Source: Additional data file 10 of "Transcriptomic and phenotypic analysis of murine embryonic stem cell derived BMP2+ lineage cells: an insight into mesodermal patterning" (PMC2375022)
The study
The authors make mouse embryonic stem (ES) cells in which the BMP2 promoter drives puromycin resistance and EGFP, select BMP2-expressing cells with puromycin, and test which genes they express and which cell types they can form, including heart muscle.

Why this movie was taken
It is a control for the heart muscle test. By its caption it shows the β-actin CGR8 line: CGR8 mouse ES cells in which the β-actin promoter drives puromycin resistance and EGFP, so selection is not tied to BMP2. In the protocol, seven-day-old embryoid bodies (cell aggregates), puromycin-treated for the last three days, are made into single cells and re-aggregated in hanging drops into secondary embryoid bodies, examined at about day 11 to 12. The exact day filmed is not stated. Single panel; the view appears to be transmitted light with a yellow cast, with no fluorescence evident. Frame interval and scale are not given.

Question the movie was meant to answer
Do these control embryoid bodies show any movement of their own, and if so where, how strong and how regular?

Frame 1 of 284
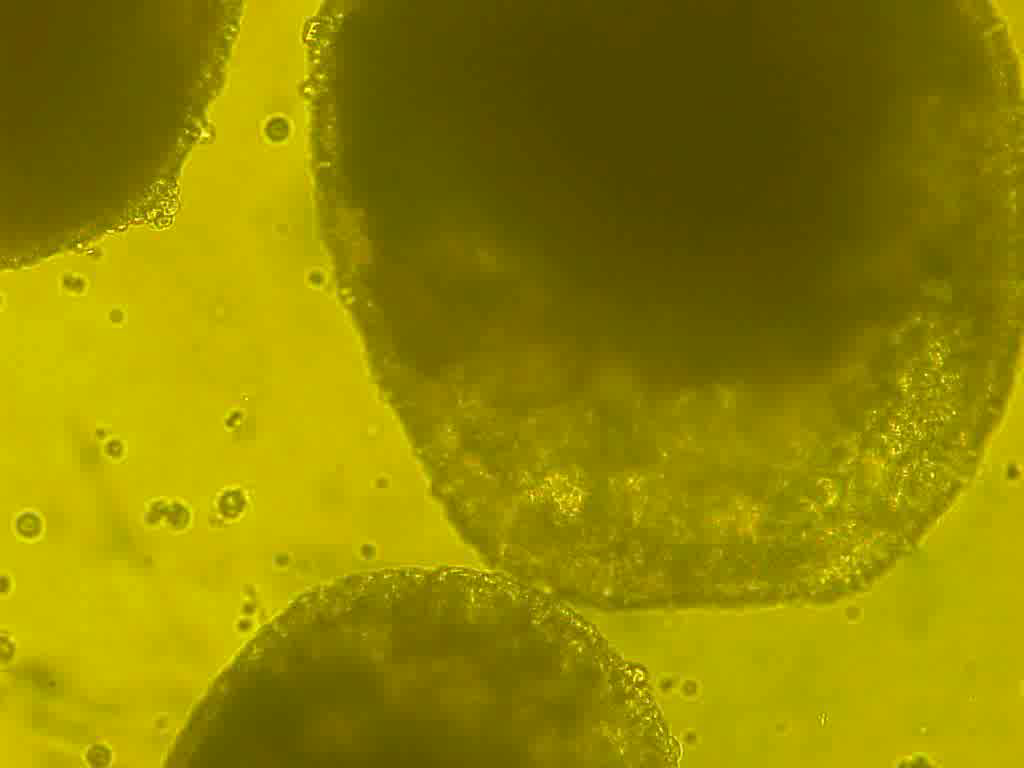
Three secondary embryoid bodies, rebuilt from dissociated cells, have compacted into separate tissues. Because the β-actin promoter is active in nearly every cell type, puromycin should have spared a broad mix of lineages here, not BMP2-expressing cells in particular, so this line shows the background against which any enrichment for heart muscle is judged. In other mouse ES cultures, mesoderm in such aggregates commonly yields cardiomyocytes from about the second week. Pacemaker-like cells depolarise spontaneously, gap junctions spread the action potential, and calcium entry with release from internal stores drives sarcomere shortening, so a coupled patch beats without nerves and tugs on passive neighbours.

The largest body has a core so thick with cells that little light passes, and a thinner, translucent, granular zone toward one end. A smooth, continuous rim bounds it, probably an epithelium-like surface layer, possibly endoderm. A smaller body lies against or just overlaps that thinner end, so a pull by one could displace the other. Rounded single cells, probably shed or dead, lie free in the medium and offer a reference for telling tissue contraction from drift. One still frame cannot show beating, and nothing in this morphology identifies heart muscle; rhythmic, local shortening would be the evidence.

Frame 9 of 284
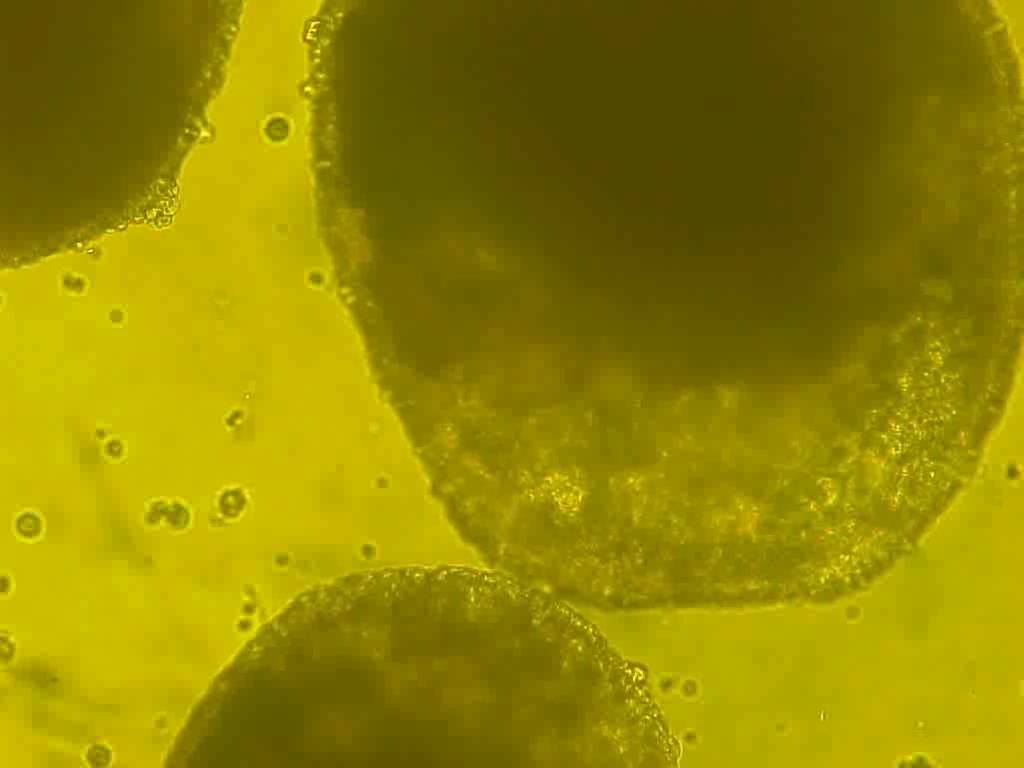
The large body twitches once, almost as soon as the recording starts. At frame 2 the middle of its thin end is drawn in toward the dense core by a little under a tenth of a shed cell's width, the refractile tissue along the flank swings outward, and by frame 4 both are nearly back. The smaller body, the third body and the shed cells take no part at the onset, so a jolt to the dish does not explain it. The tissue itself is being pulled.

Shortening and recoil this brief fit a small coupled patch of cardiomyocytes, in which calcium enters, sarcomeres shorten and passive neighbours are dragged along. One twitch is not yet a beat, because rhythm is the stronger evidence and nothing here marks the cell type. A fainter shimmer shared by all three bodies follows and blurs the rest of this stretch, so I would not read it as further contraction.

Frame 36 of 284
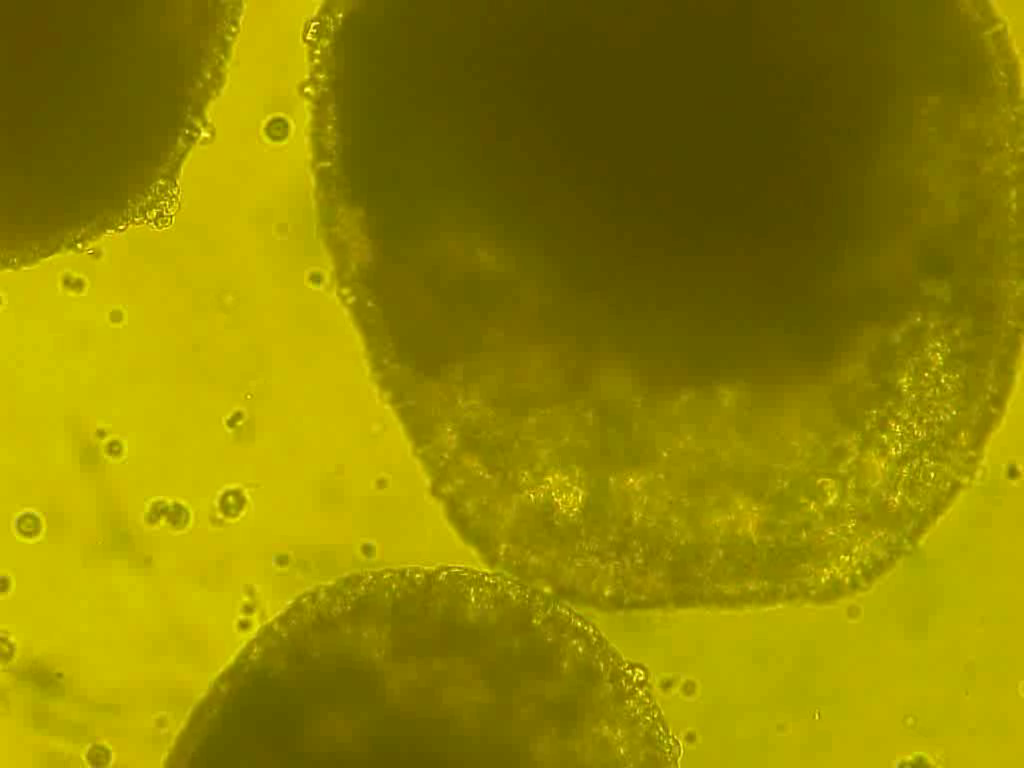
The large body contracts again at frame 22, about 20 frames after its first twitch, and in the same pattern. The thin end moves toward the dense core by about a tenth of a shed cell's width, the refractile flank swings outward, and nearly all of the shift has recoiled one frame later. Between the two twitches the tissue lies at rest. The repeat in the same place and direction makes a pacemaker-driven patch of heart muscle more likely than a chance disturbance.

The smaller body hardly moves although it touches or overlaps this very end, and the shed cell just outside the rim stays put. The pull is therefore generated inside the large body and is too weak to stir its surroundings. Shortening takes up only one or two frames of the cycle, so the tissue rests for most of it. The dense core passes too little light to follow, so the muscle could lie there and merely carry the translucent tissue with it.

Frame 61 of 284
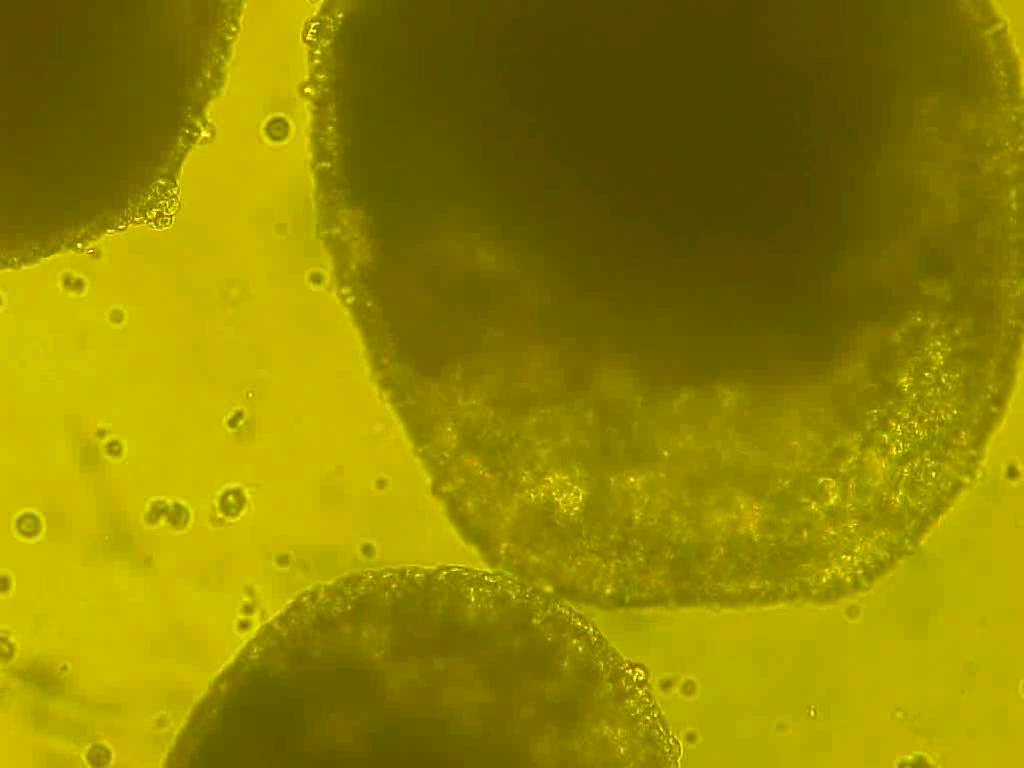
The large body now beats: it contracts at frame 41 and again at frame 61, spacing its twitches 19 and then 20 frames apart. At frame 61 it is caught contracted, with the middle of the thin end drawn toward the dense core and the refractile flank displaced outward. The upper part of the opposite rim edges toward the thin end. Together these movements suggest slight shortening along the long axis with a small turn, as if an off-centre patch were pulling.

Such even spacing is what spontaneous pacemaker depolarisation would give, with gap junctions making a group of cells shorten together. The smaller and third bodies stay still at both beats. Fine specks in the medium creep steadily and do not rock in time with the tissue, so the beat does not visibly stir the fluid. The movement, about a tenth of a shed cell's width, is weak and confined to one of the three bodies.

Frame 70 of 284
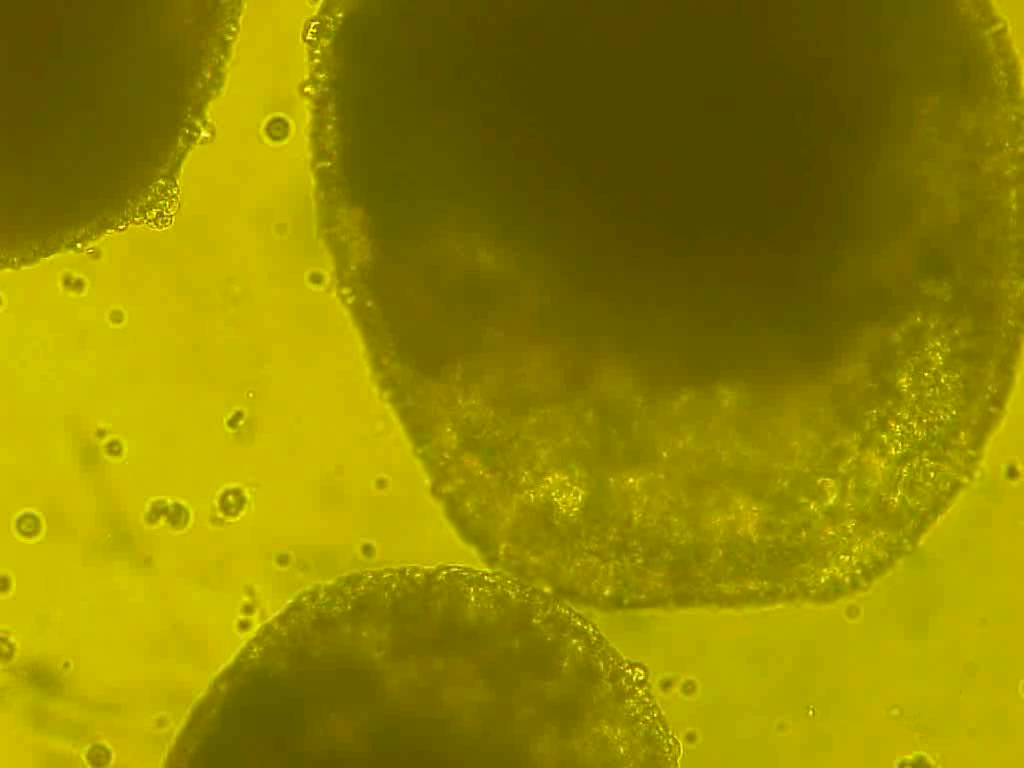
The large body relaxes straight after its frame 61 beat and then stays in the resting part of its cycle. By frame 62 the thin end has recoiled most of the way, and no further contraction follows up to frame 70, as expected for a rhythm of about 20 frames. Calcium has probably been returned to stores and cleared from the sarcomeres, and the stretched passive tissue pulls the thin end back out.

A faint shimmer runs through these frames, but the margins of the other bodies share it and it alternates from frame to frame without the beat's direction, so it is probably vibration or compression rather than weak contraction. The specks in the medium keep creeping, so time is passing while the muscle rests. The return to the same outline each time says the contraction leaves no lasting deformation.

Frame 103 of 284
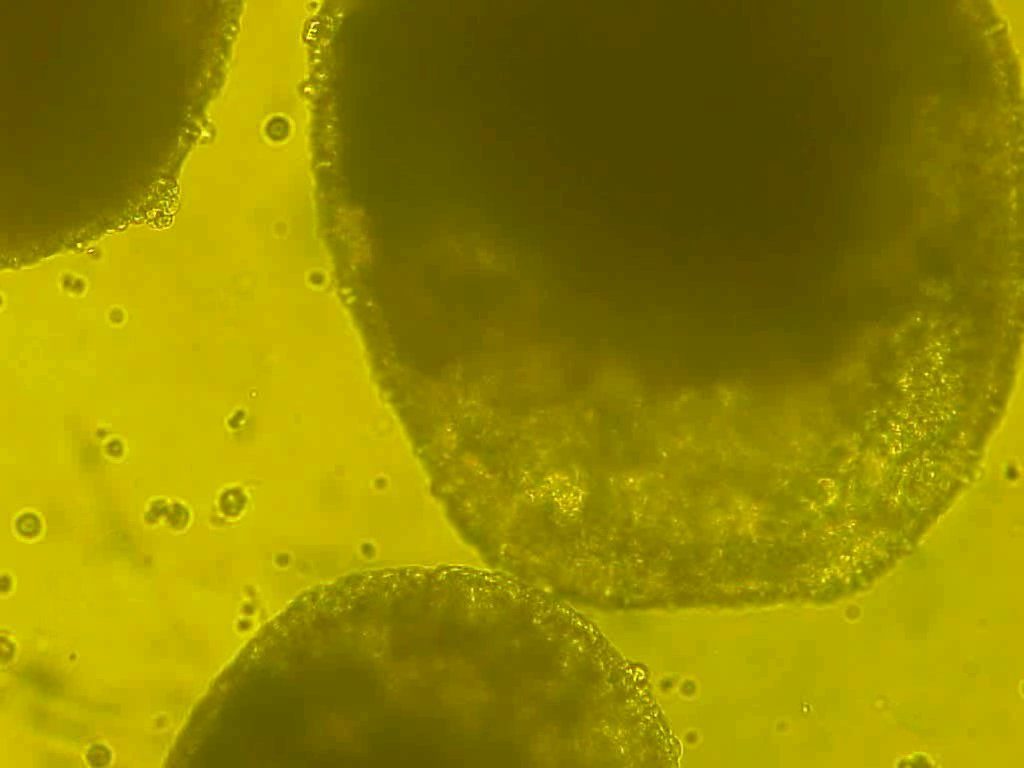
The large body contracts at frames 78 to 79, 18 frames after its previous beat, then falls silent when the next beat is due. The thin end and the refractile flank move in the same directions as before, a little less far, while the smaller and third bodies stay still. Around frames 97 to 99, where the rhythm predicts another contraction, the thin end does not move. A slight shimmer near frames 101 to 103 is shared by the other bodies, so it does not count as a late beat.

A missing beat could mean that the pacemaker failed to fire, or that it fired and the impulse did not spread through the patch. Poor gap-junction coupling in young muscle could cause the second. A beat lost between stored frames is also possible, because each one is so brief.

The fine specks travel in straight, steady paths toward the large body from both sides, which fits slow convection better than Brownian wandering.

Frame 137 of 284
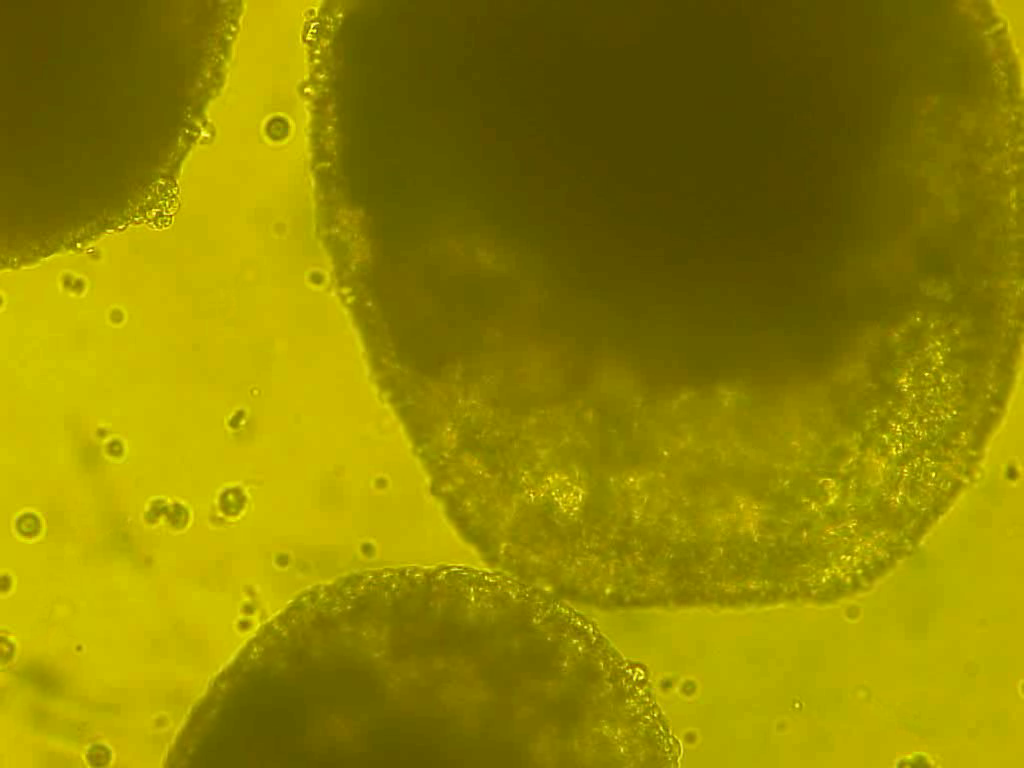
The large body resumes beating, with contractions at frames 115 and 137. Frame 115 comes 36 frames after the last beat, twice the preceding interval of 18, so one beat seems to have been missed while the underlying rhythm carried on. That pattern suits a pacemaker that kept time while one impulse failed to spread, although a single beat falling between stored frames would look the same. The next interval is 22 frames, slightly longer than before.

Both beats repeat the earlier movement: the thin end is pulled toward the dense core, the flank swings outward, and at frame 137 the tissue is seen at full displacement. The pull again stops at the large body's own surface, leaving the smaller body, the third body and the shed cells where they were. Fine specks drift on without rocking, so slow convection, not the beat, is moving them.

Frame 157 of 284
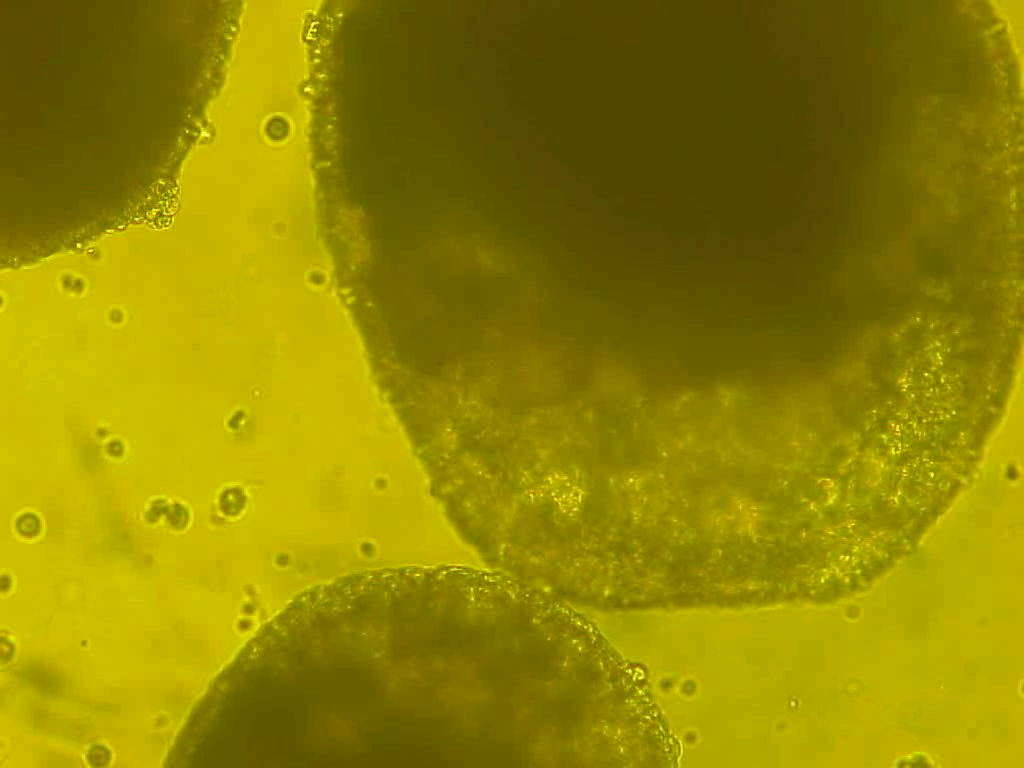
The large body relaxes from the beat at frame 137 and rests through the remainder of this stretch. One frame after the peak the thin end is almost back at its resting place, and it stays there for the next 19 frames. Mouse ES-derived cardiomyocytes elsewhere show calcium-linked contraction peaks of roughly 0.4 to 0.5 s (PMC5347996). If this beat lasts about as long, frames one or two apart would be separated by tenths of a second, and a cycle of some 20 frames would last several seconds. That is a guess, because the frame interval is not given, but it would make this a slow rhythm.

The long rest fits few or immature pacemaker cells, or cooling on the microscope stage, and the movie cannot choose between them. Fine specks continue toward the large body from both sides without any back-and-forth.

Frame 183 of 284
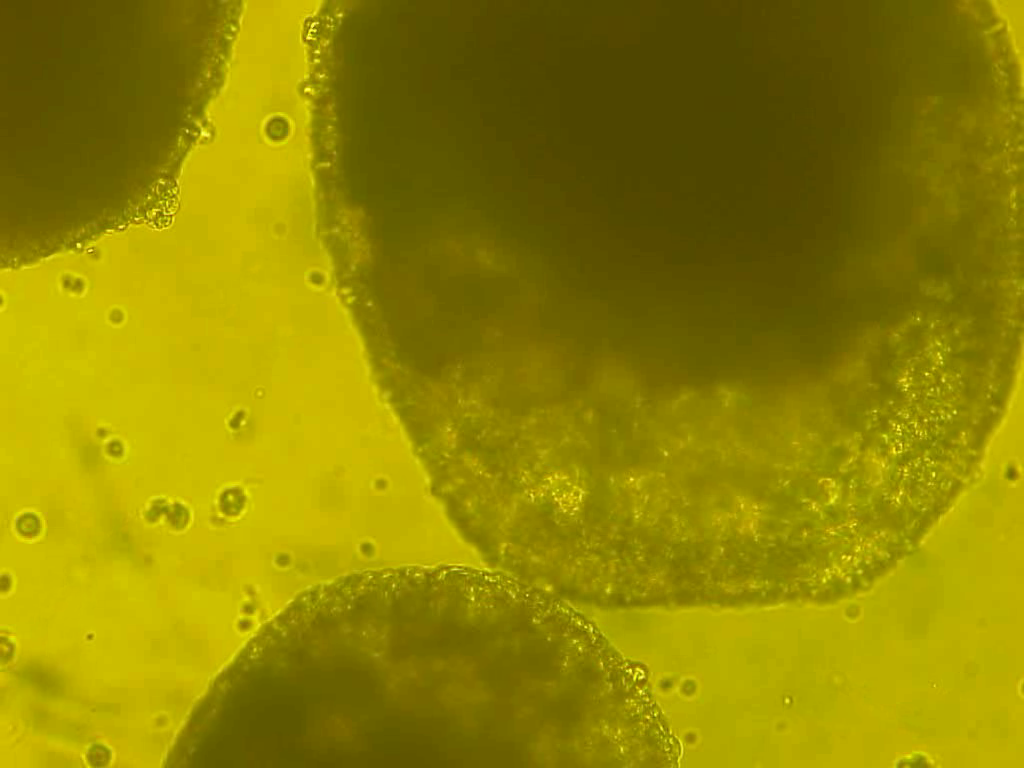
The large body beats twice, weakly at frames 160 to 161 and strongly at frame 183. The intervals, about 23 frames each, are longer than the 18 to 20 frames of the early beats, so the pacemaker may be slowing. The first contraction moves the thin end only about half as far as the others and is spread over two frames. Either fewer cells were recruited or its peak fell between exposures.

At frame 183 the thin end is drawn toward the dense core by about a tenth of a shed cell's width and the refractile flank is swung outward. The cell clumps on the margins of the other two bodies stay in place, so those bodies neither beat nor feel this one. The steady site and direction over many beats point to one fixed contractile region and not to a wandering focus.

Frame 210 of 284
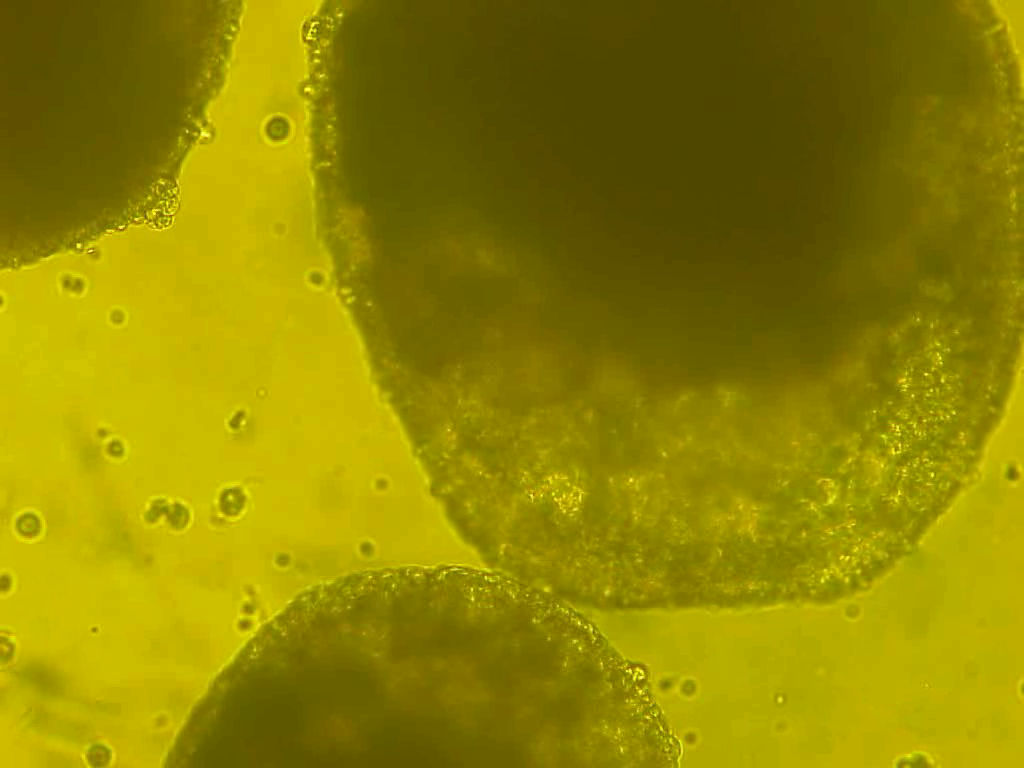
The large body relaxes from its frame 183 beat and contracts once more at frame 208, after 25 frames, the longest gap so far without an apparent missed beat. The contraction is full-sized: the thin end moves toward the dense core, the refractile flank swings outward, and by frame 210 the tissue is back at rest. Strength has therefore held up while the intervals have lengthened, which suggests that impulse generation is slowing and not that the muscle is tiring.

The smaller body's edge and its attached cell clump stay still through the beat, as does the shed cell just outside the large body's rim. In the medium, two neighbouring specks creep by about the same amount in the same direction while one on the other side creeps the opposite way. None rocks with the beat, so they report slow convection.

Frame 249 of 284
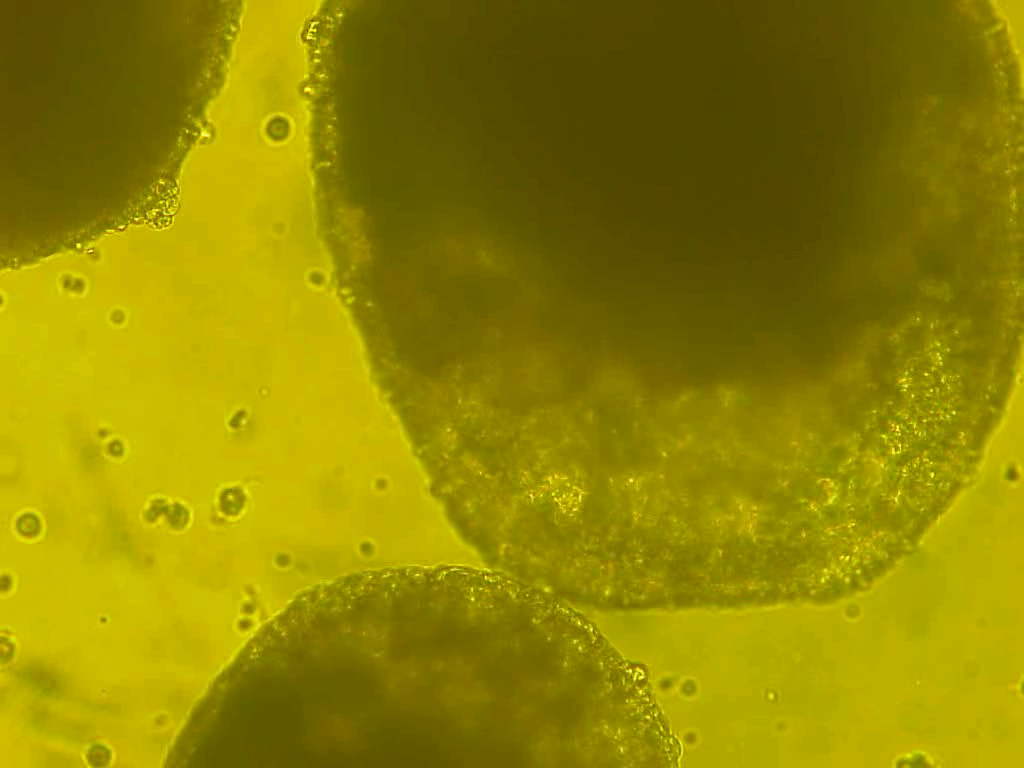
The large body contracts at frame 228, 20 frames after its last beat, and then rests to the end of this stretch. The shorter interval shows that the rhythm is not simply slowing; it varies between about 18 and 25 frames. Beat-to-beat variation of this kind is known in cardiomyocytes derived from stem cells (PMC6773847), and could come from a small pacemaker group whose firing is not steadied by many coupled neighbours.

The movement keeps its form: the thin end is drawn toward the dense core, the flank swings outward, and the opposite upper rim edges toward the thin end. The grape-like clump on the third body and the cell resting near the large body's flank do not move with it. By frame 249 another beat is about due and has not appeared, so the tissue is either late or about to miss one. The fine specks keep their slow drift toward the large body.

